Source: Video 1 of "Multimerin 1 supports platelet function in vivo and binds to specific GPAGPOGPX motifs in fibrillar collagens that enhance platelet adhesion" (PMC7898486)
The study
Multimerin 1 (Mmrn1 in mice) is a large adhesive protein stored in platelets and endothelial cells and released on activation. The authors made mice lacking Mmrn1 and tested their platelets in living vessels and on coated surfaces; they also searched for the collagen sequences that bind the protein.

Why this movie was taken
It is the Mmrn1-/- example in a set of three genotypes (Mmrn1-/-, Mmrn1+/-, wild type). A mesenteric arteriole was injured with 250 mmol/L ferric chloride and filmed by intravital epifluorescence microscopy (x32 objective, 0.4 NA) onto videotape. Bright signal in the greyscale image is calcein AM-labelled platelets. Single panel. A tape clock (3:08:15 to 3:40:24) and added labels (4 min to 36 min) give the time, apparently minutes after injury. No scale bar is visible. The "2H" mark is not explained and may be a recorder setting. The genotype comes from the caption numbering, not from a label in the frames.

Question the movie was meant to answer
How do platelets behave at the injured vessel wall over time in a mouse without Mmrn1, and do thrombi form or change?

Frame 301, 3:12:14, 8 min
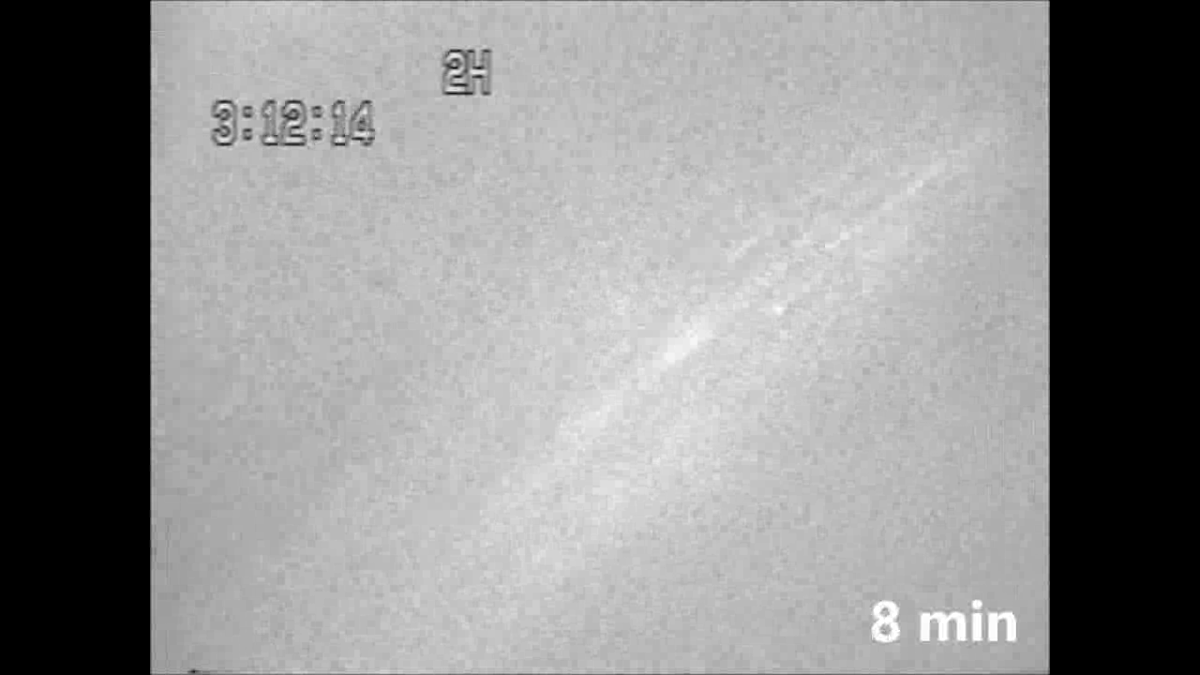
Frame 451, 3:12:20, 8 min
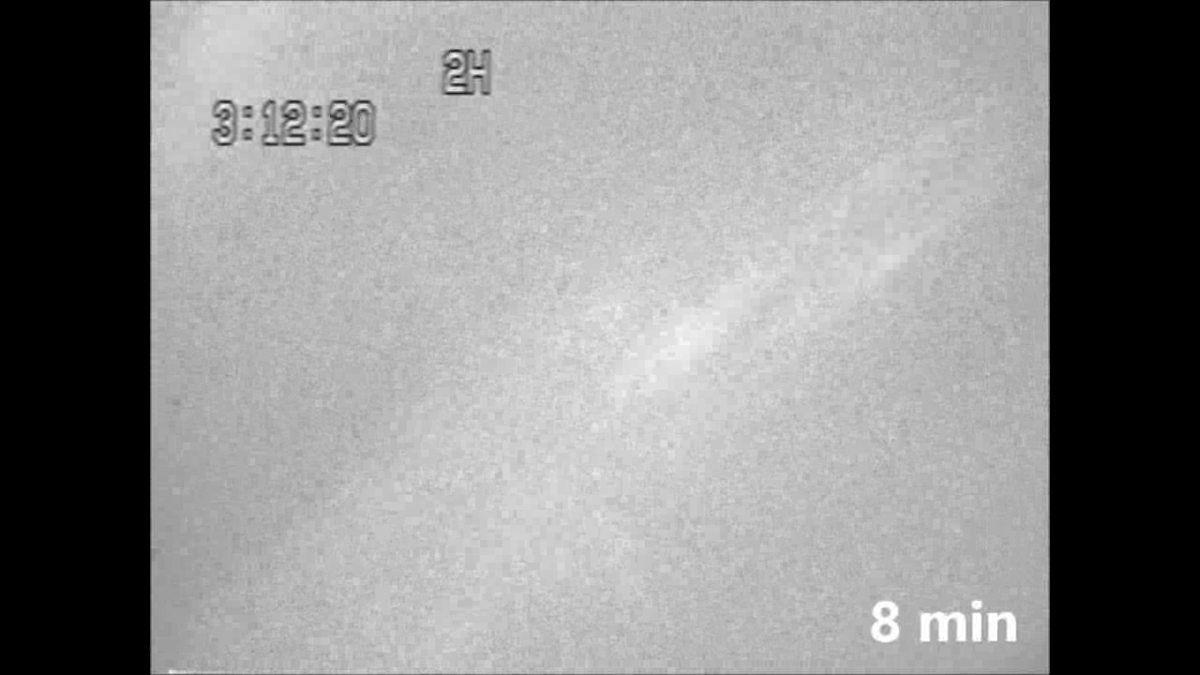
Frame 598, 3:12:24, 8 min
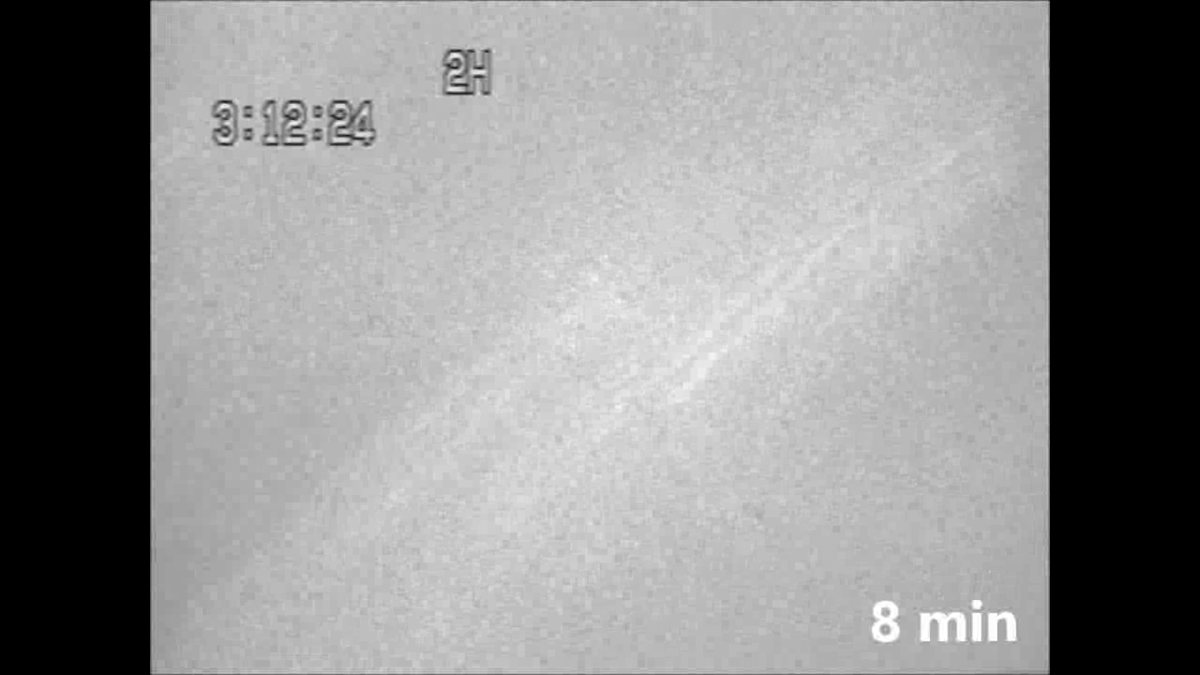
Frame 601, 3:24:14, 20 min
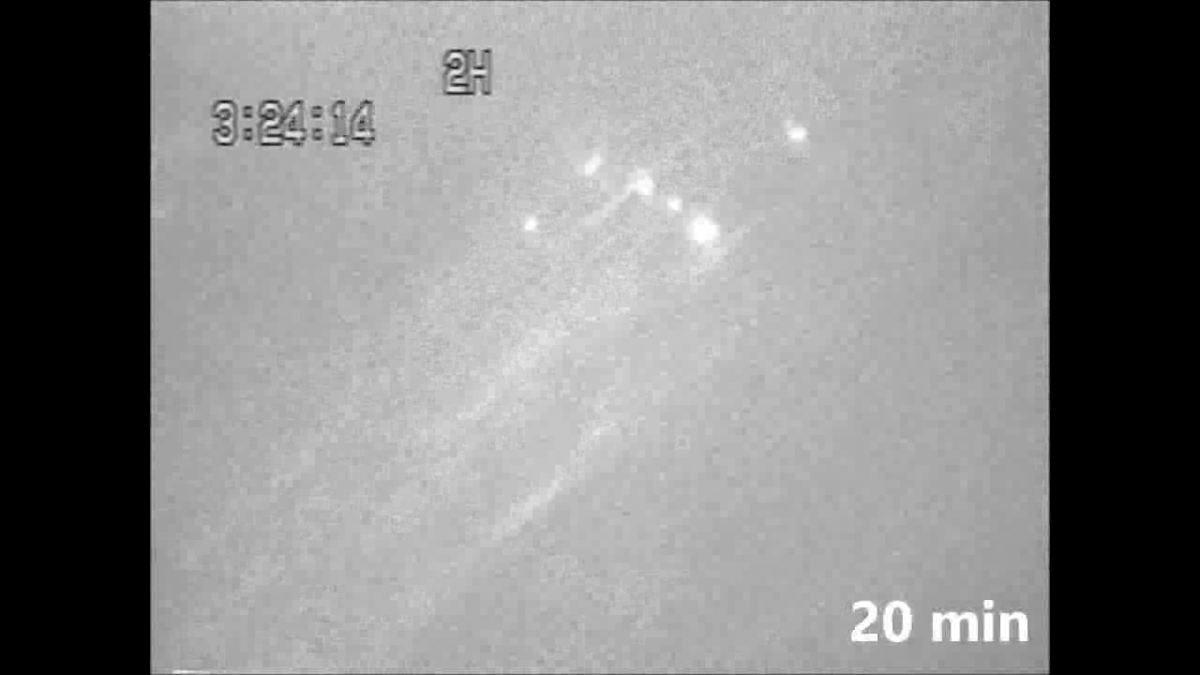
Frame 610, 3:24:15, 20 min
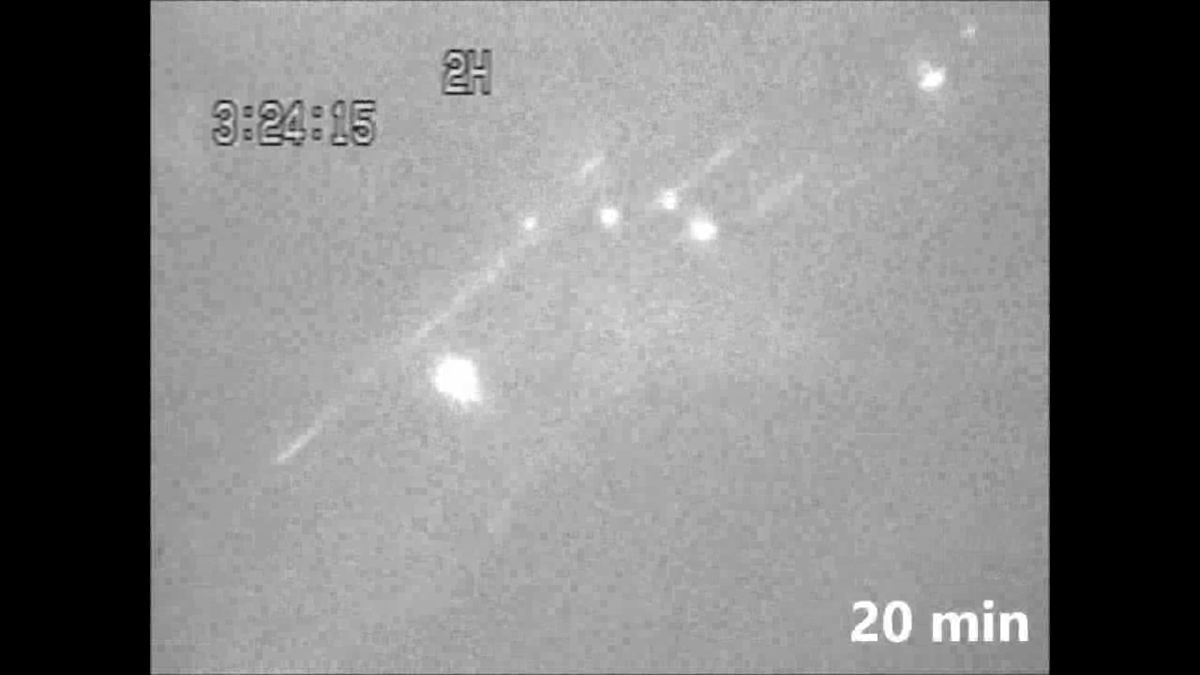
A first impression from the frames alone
Brief capture becomes common late, but no deposit ever accumulates. Seen: at 4 min nearly every labelled body is an axial streak; at 8 min only a few pause; at 20 min many compact round bodies are held while neighbours streak past; at 36 min holding continues. No site grows into a mass in any sampled segment. Established: GPIb on von Willebrand factor gives reversible tethering, while accumulation needs integrin activation and recruitment. Inference: the wall becomes more able to tether over tens of minutes without moving on to stable adhesion and recruitment, so loss of multimerin 1 may affect bond lifetime more than first contact. A shifted field, refocusing or late leukocyte-platelet interaction could also explain the rise.

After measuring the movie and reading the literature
Brief late platelet holds, but genotype is uncertain
In one injured mouse arteriole, bright bodies that held still for about a quarter of a second or longer rose from 1 at 4 min to 52 at 20 min and 26 at 36 min (10 s samples) with no clot in those samples, but the view shifted in between and the same recording is also published under a different genotype, so neither a change in the wall nor loss of multimerin 1 is proved as the cause.

Two limits come first. The movie is one vessel whose view shifted between 8 and 20 min, just where the change occurs, and its genotype is uncertain. Fixed-focus, continuous or repeat recordings that would settle the cause do not exist in the files.

Seen: the first reader's description holds in the four 10 s samples. I tracked compact bodies that stayed in place for at least 0.27 s. There were 1, 9, 52 and 26 at 4, 8, 20 and 36 min, and 0, 3, 19 and 6 lasted half a second or more. The same detector on inverted frames gave 2, 2, 2 and 0, so the 4 min count is no more than noise. Low thresholds fail this control and were dropped. Single bodies appear and vanish in steps while neighbours streak past. The count falls after 20 min, and one body stayed 7.7 s. No mass formed in the four samples, whereas the wild-type movie fills with deposit by 8 min. The unrecorded gaps are long enough to hide a thrombus that came and went.

Cause, untested: bodies held at 8 min look blurred, and the 20 min clip opens with a jump. A search at coarser scales kept the same order and found none at 4 min at strict thresholds, so focus alone does not easily explain the rise. Yet the paper's Figure 2B plots roughly 35-40 localised platelets per minute at 3-5 min in deficient mice, about six or seven per 10 s, and I find none or one. The early clip may therefore miss attached platelets. I put a real rise at about 50% and field or focus at about 35%. Leukocytes are possible, since many held bodies are wider than streaks.

Genotype: Video S2, captioned Mmrn1+/-, is the same recording as S1, captioned Mmrn1-/-. They share clock, bodies and instants, and 4 of 4 segments align at one sharp lag. S2 is thus no replicate, and I cannot tell which caption is right. Bond lifetime and multimerin 1 remain inference; the wild-type 4 min clip also has brief holds.

The paper reports reduced early localisation, late or absent thrombi and, in Figure 2A, isolated late spots. It places multimerin 1 after tethering but plots no late dwell. Contact without aggregation is known in integrin-null platelets. What remains new is small: late counts in one vessel, and a duplicated movie that should be checked against the tapes.

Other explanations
Moved field or focal plane is the main cause of the rise: about 35%. For: shift and blur change between 8 and 20 min, opening jump at 601-613, mismatch with Figure 2B at 4 min. Against: a coarse search at 4 min finds no blurred held bodies (0); but a strongly defocused platelet could fall below noise, and no known blurred case was planted to test this.
Leukocytes or mixed clumps are the held bodies: about 15% (may coexist with either). For: many are wider than streaks (8-9 against 5-6 px) and several slide by up to about 10 px roughly along the vessel, which tissue drift could also give. Against: small bodies exist too (10th percentile about 6 px); saturation and blur widen. No label or scale bar decides it.
Slow or intermittent flow: under 5%; neighbours streak in the same frames. Flow speed was not measured.
Noise, compression, fixed spot: under 2% for the 20 and 36 min counts at strict thresholds; likely for many of the 4 and 8 min counts.
Thrombus formed and shed in the gaps (8-20, 20-36 min): 10-15%, not testable. This concerns the no-deposit claim, not the rise.
Multimerin 1 limits bond lifetime: not testable. The wild-type 4 min clip gave 31 holds >=0.27 s, 9 >=0.53 s and 4 >=1 s over a view including tissue, so lower early contact is equally compatible.

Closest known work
Nearest: PMC7898486 (opened, source): same model, isolated spots without a mass in Figure 2A, no thrombus in some deficient mice, Mmrn1 placed after tethering. Left as new: counts and dwell times of holds at 8, 20 and 36 min in one recording of uncertain genotype, and the S1/S2 duplication.
PMC12396298 (opened, passages): platelets lacking all integrins adhere singly on collagen without aggregating and adhere normally to VWF, with barely any adhesion after ferric chloride in the carotid. Same contact without aggregation; different gene and vessel, no late rise.
PMC5175582 (opened, passages): MMRN1 binds VWF A1A2A3 and supports high-shear adhesion through GPIb in vitro; cites the double-deletion mice. No late holding.
PMC4876317 (opened, passages): VWD type 2B mice do not occlude mesenteric arterioles in 60 min; no dwell times in the passages read.
PMC3382782 (not opened, abstract only): GPIb-VWF binding gives transient adhesion.
The 2010 double-deletion mouse paper was not found in the search, so not checked.

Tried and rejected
Low detection thresholds (null as high as signal). First streak-length measure (caught frame edges); second crashed at 36 min and gave inconsistent lengths, so no flow-speed claim. A check printed nothing; replaced by a check. Single-body counts in S3 after 4 min not attempted, because a continuous deposit defeats tracking. A check's side-by-side picture chose mismatched frames for two of four examples because it maximised single-frame correlation; the lag analysis and the a check pairs are the evidence used. No calls remained for further tests or for the unopened figures.

